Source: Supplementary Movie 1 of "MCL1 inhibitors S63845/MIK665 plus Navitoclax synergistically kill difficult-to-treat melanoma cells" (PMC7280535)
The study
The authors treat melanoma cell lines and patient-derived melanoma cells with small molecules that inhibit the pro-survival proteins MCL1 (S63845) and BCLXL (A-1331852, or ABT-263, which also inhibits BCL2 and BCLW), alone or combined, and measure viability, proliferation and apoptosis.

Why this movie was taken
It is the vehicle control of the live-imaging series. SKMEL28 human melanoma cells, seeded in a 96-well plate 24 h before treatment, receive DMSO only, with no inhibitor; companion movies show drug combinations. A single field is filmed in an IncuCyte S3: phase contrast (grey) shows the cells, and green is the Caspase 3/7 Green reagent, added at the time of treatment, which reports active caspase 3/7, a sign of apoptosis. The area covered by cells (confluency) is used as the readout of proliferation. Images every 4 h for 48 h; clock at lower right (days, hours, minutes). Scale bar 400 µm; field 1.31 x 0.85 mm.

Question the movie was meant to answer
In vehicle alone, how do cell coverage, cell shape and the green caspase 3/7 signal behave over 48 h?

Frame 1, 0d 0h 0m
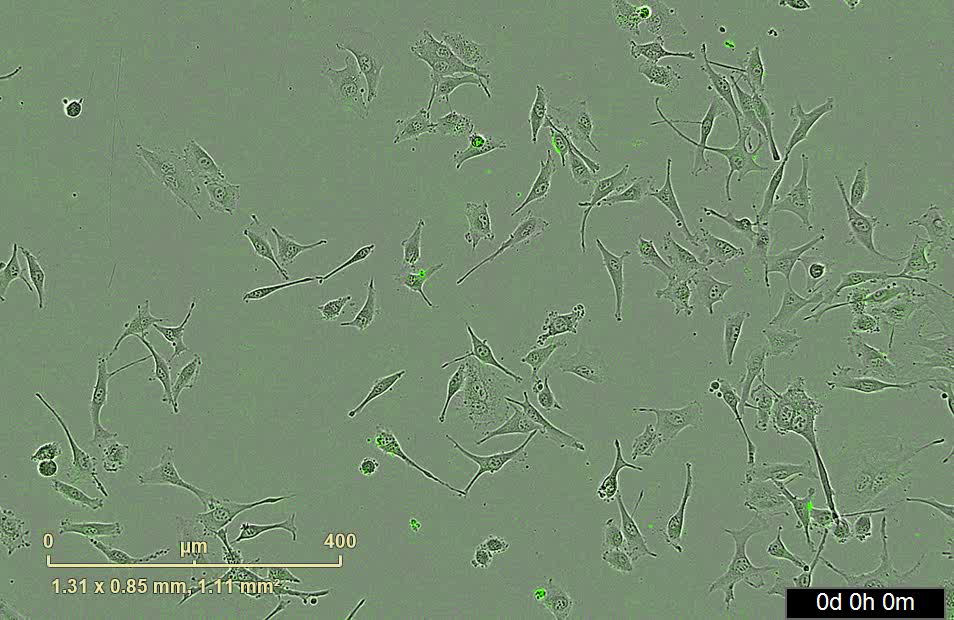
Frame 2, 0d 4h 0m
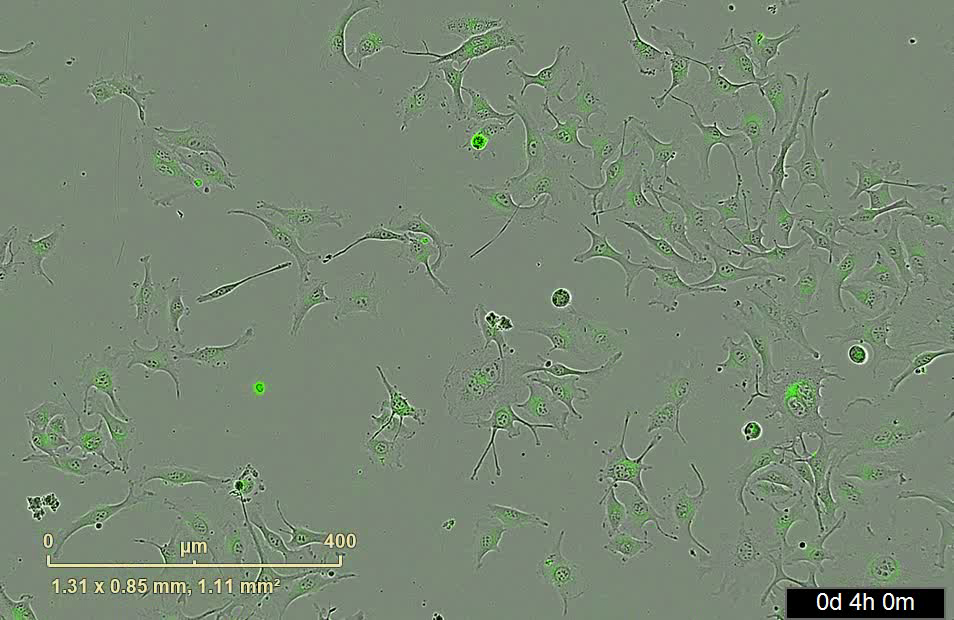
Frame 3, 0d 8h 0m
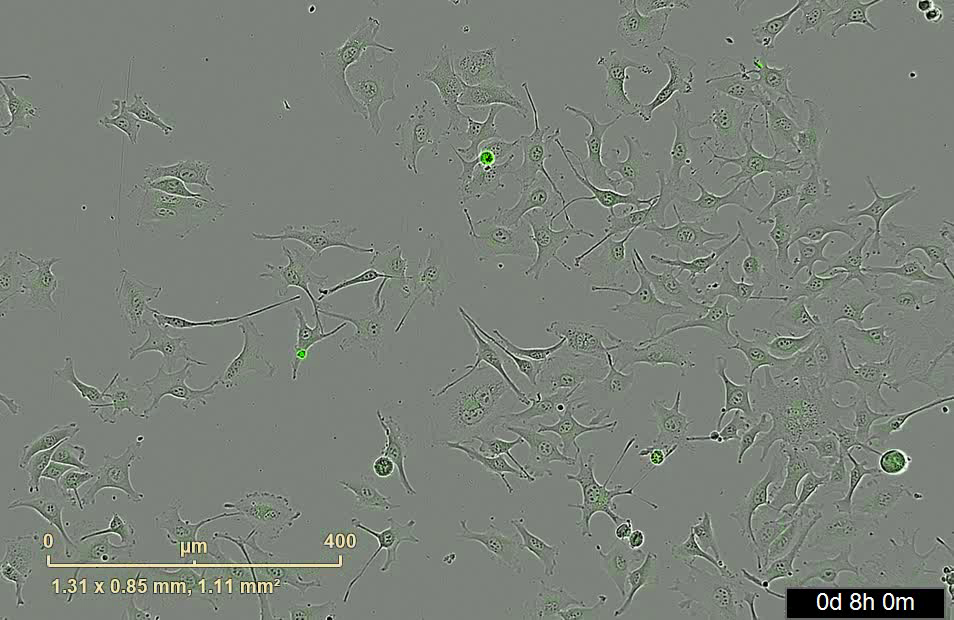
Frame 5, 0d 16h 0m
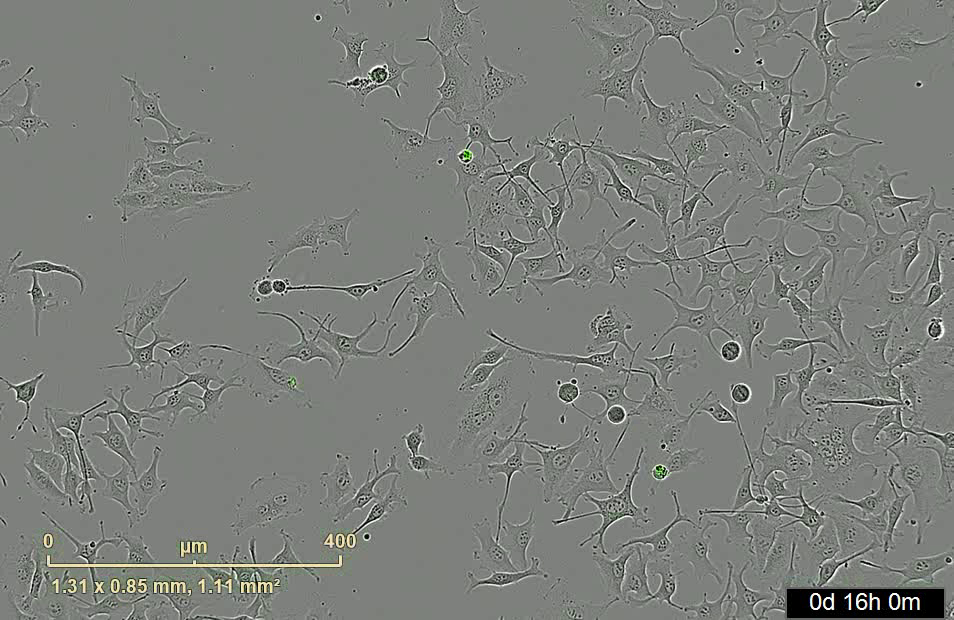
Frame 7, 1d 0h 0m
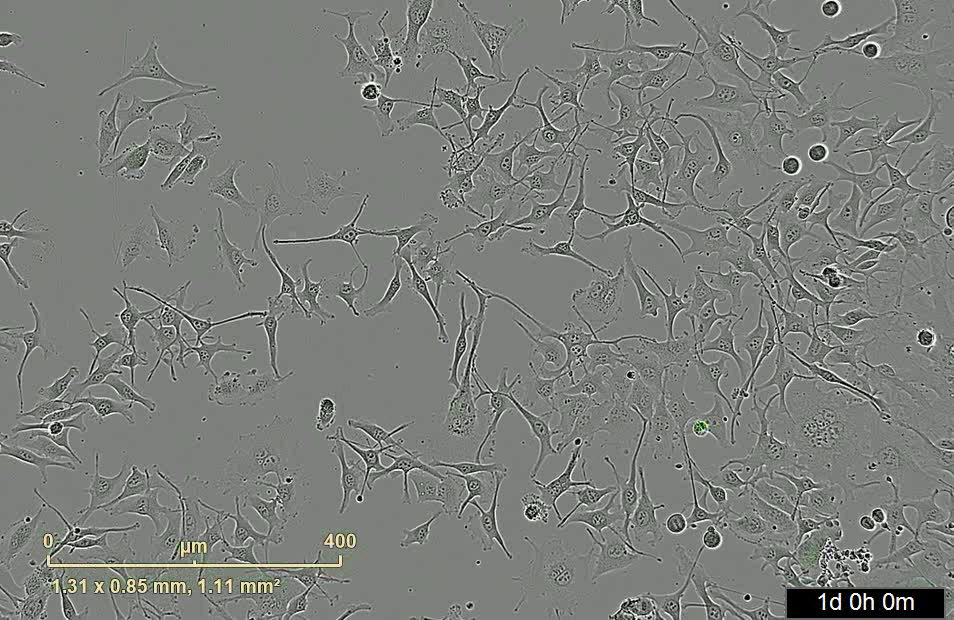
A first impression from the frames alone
A giant melanoma cell seems to go from one or two large nuclei to a cluster of many nuclear bodies without visible rounding, then survives to 48 h. Seen: at 0-4 h the broad cell here appears to hold one or two large nuclei with clear nucleoli. From 8-16 h the apparent same cell holds a granular cluster of many nuclear bodies. It stays flat in every frame, keeps that cluster to 48 h and becomes very broad. Inference: a nucleus rebuilt as many micronuclei within 4-8 h fits failed or multipolar mitosis, or mitotic slippage, in a gap between images. Nuclear fragmentation would normally suggest apoptosis, but this cell lives about 40 h more without lasting caspase 3/7 signal. Identity across the early field shifts is not certain, and vacuoles could mimic nuclear bodies.

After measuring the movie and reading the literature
Two-nucleus giant melanoma cell becomes multinucleate and survives
In untreated melanoma cells, one giant cell with two large nuclei became, within 4-8 hours, a cell with about six smaller nuclei and stayed alive to the end of the film; a division that never split the cell is the likeliest but unseen cause.

The cause cannot be tested in this movie: there is one image every 4 h and no DNA or envelope marker. What can be tested, the change itself, is real in the one cell named.

In vehicle-only SKMEL28, a broad cell in the lower right holds two large nuclei at 0 and 4 h, about four indistinct speckled clumps at 8 h, and about six separately rimmed nuclei with nucleoli at 12 h. The field jumps 20-40 px between images; after removing the jumps the cell moves only 6, 15, 6 and 31 px over the first five images and keeps recognisable neighbours. It is very likely one cell and is flat and intact at 48 h.

'Many micronuclei' is wrong. The bodies are about 17 um across, near ordinary nuclear size, and replace nuclei of about 27 um (hand measured). This is multinucleation.

The likeliest route, about 65%, is a mitosis hidden in the 4 h gap, with nuclei re-forming but the cell not splitting. The best support is another large cell, rounded with retraction fibres at 28 h and a persistent multi-body cluster at 32 h. But this is 1 of 3 large rounded cells followed; the other two did not clearly do it. Nucleolus-like spots are smaller (13.0 to 4.7 px) and more numerous (11 to 31) at 8 h while field values hold steady, as expected after mitosis. This is weak: a second count shows no clear rise, contrast inside the cell is lowest at 8 h, and spot area dips again late. Flattening alone is unlikely, since another flat binucleate giant kept two nuclear groups to about 44 h. Slippage, multipolar spindle and failed furrow cannot be separated; fusion is not excluded.

The green patch at 4 h lies mainly beside the nuclei and fades. Similar patches occur in other flat cells and in a drug-movie giant at 0 h, so it is probably background. That binucleate giant, under S63845 plus ABT-263, rounds, blebs and turns strongly green by 4 h.

The paper reports only caspase and confluency curves. The biology is known: a multinucleate ovarian cancer cell makes at least six nuclei at once, acytokinetic multinucleation is filmed in untreated sarcoma lines, and SK-MEL-28 has 8.4% multinucleated cells in a transfection control, origin unresolved. What is left as new is one live example in this line. Reporter imaging every 5-10 min would settle the route.

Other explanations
1. Fusion with, or engulfment of, neighbours (15%). For: bodies are of ordinary neighbour size, neighbours touch the cell and not all were tracked. Against: the two original 27 um nuclei are no longer recognisable at 8-12 h. Not excluded.
2. Nuclei already multilobed or stacked, revealed as the cell flattened (12%). For: the cell is more compact at 0 h and the upper-right nucleus at 4 h is unclear. Against: the lower-left nucleus at 4 h is one large outlined body; another flat binucleate giant kept two groups to about 44 h, though that is one cell and it looks lobed at 48 h.
3. Amitotic nuclear fragmentation in interphase (4%). For: no rounding is seen. Against: 4 h sampling makes that uninformative.
4. Two different cells before and after 8 h (2%). Against: stage-corrected tracking and neighbours.
5. Vacuoles mimicking nuclei (1%). Against: rims and nucleolus-like spots at 12-20 h, and no separate single nucleus.
6. Apoptotic fragmentation (1%). Against: flat to 48 h without nuclear green; a binucleate giant under S63845 plus ABT-263 rounds, blebs and turns strongly green by 4 h (one cell).

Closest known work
Nearest: PMC9957731 (opened, passages): a multinucleate ovarian cancer giant cell enters one synchronous metaphase and yields at least six nuclei without splitting. Same outcome; there with H2B/tubulin reporters, here without.
PMC2669054 (opened, passages): untreated myxofibrosarcoma lines filmed every 15 min; most multinucleated cells arise by acytokinetic division, one seemed to fuse. Same proposed process, other tumour.
PMC13145898 (opened, passages): SK-MEL-28; 8.4% of GFP-control cells multinucleated, 26.2% with RIPOR2. Same line; the authors leave fusion versus cytokinesis failure unresolved.
PMC6721694 (opened, passages): polyploid cells from slippage, failed cytokinesis or fusion go on to multipolar divisions; carcinoma lines after heat, with controls.
PMC9287415 (search abstract only): BRAF V600E induces genome doubling by suppressing cytokinesis; may explain the binucleate start.
PMC5355243 (search abstract only): binucleate intermediates undergo multipolar divisions after asbestos.
Left as new: only one live example in vehicle-treated SK-MEL-28.

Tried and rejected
Plain phase correlation gave inconsistent shifts of up to 275 px, so template matching was used. Blob counting of nucleoli saturated at the smallest scale. Local-minimum counts gave no clear rise at 8 h, against the dark-spot count in a check. Large rounded cells at 8 h and at 32 h were followed and gave no clear multi-nuclear cluster. A four-nucleus cell at 40-48 h could not be traced back with confidence. Descent of the second cell from a two-nucleus profile at 24 h is not claimed, because two mononucleate cells at 28 h could account for those nuclei.

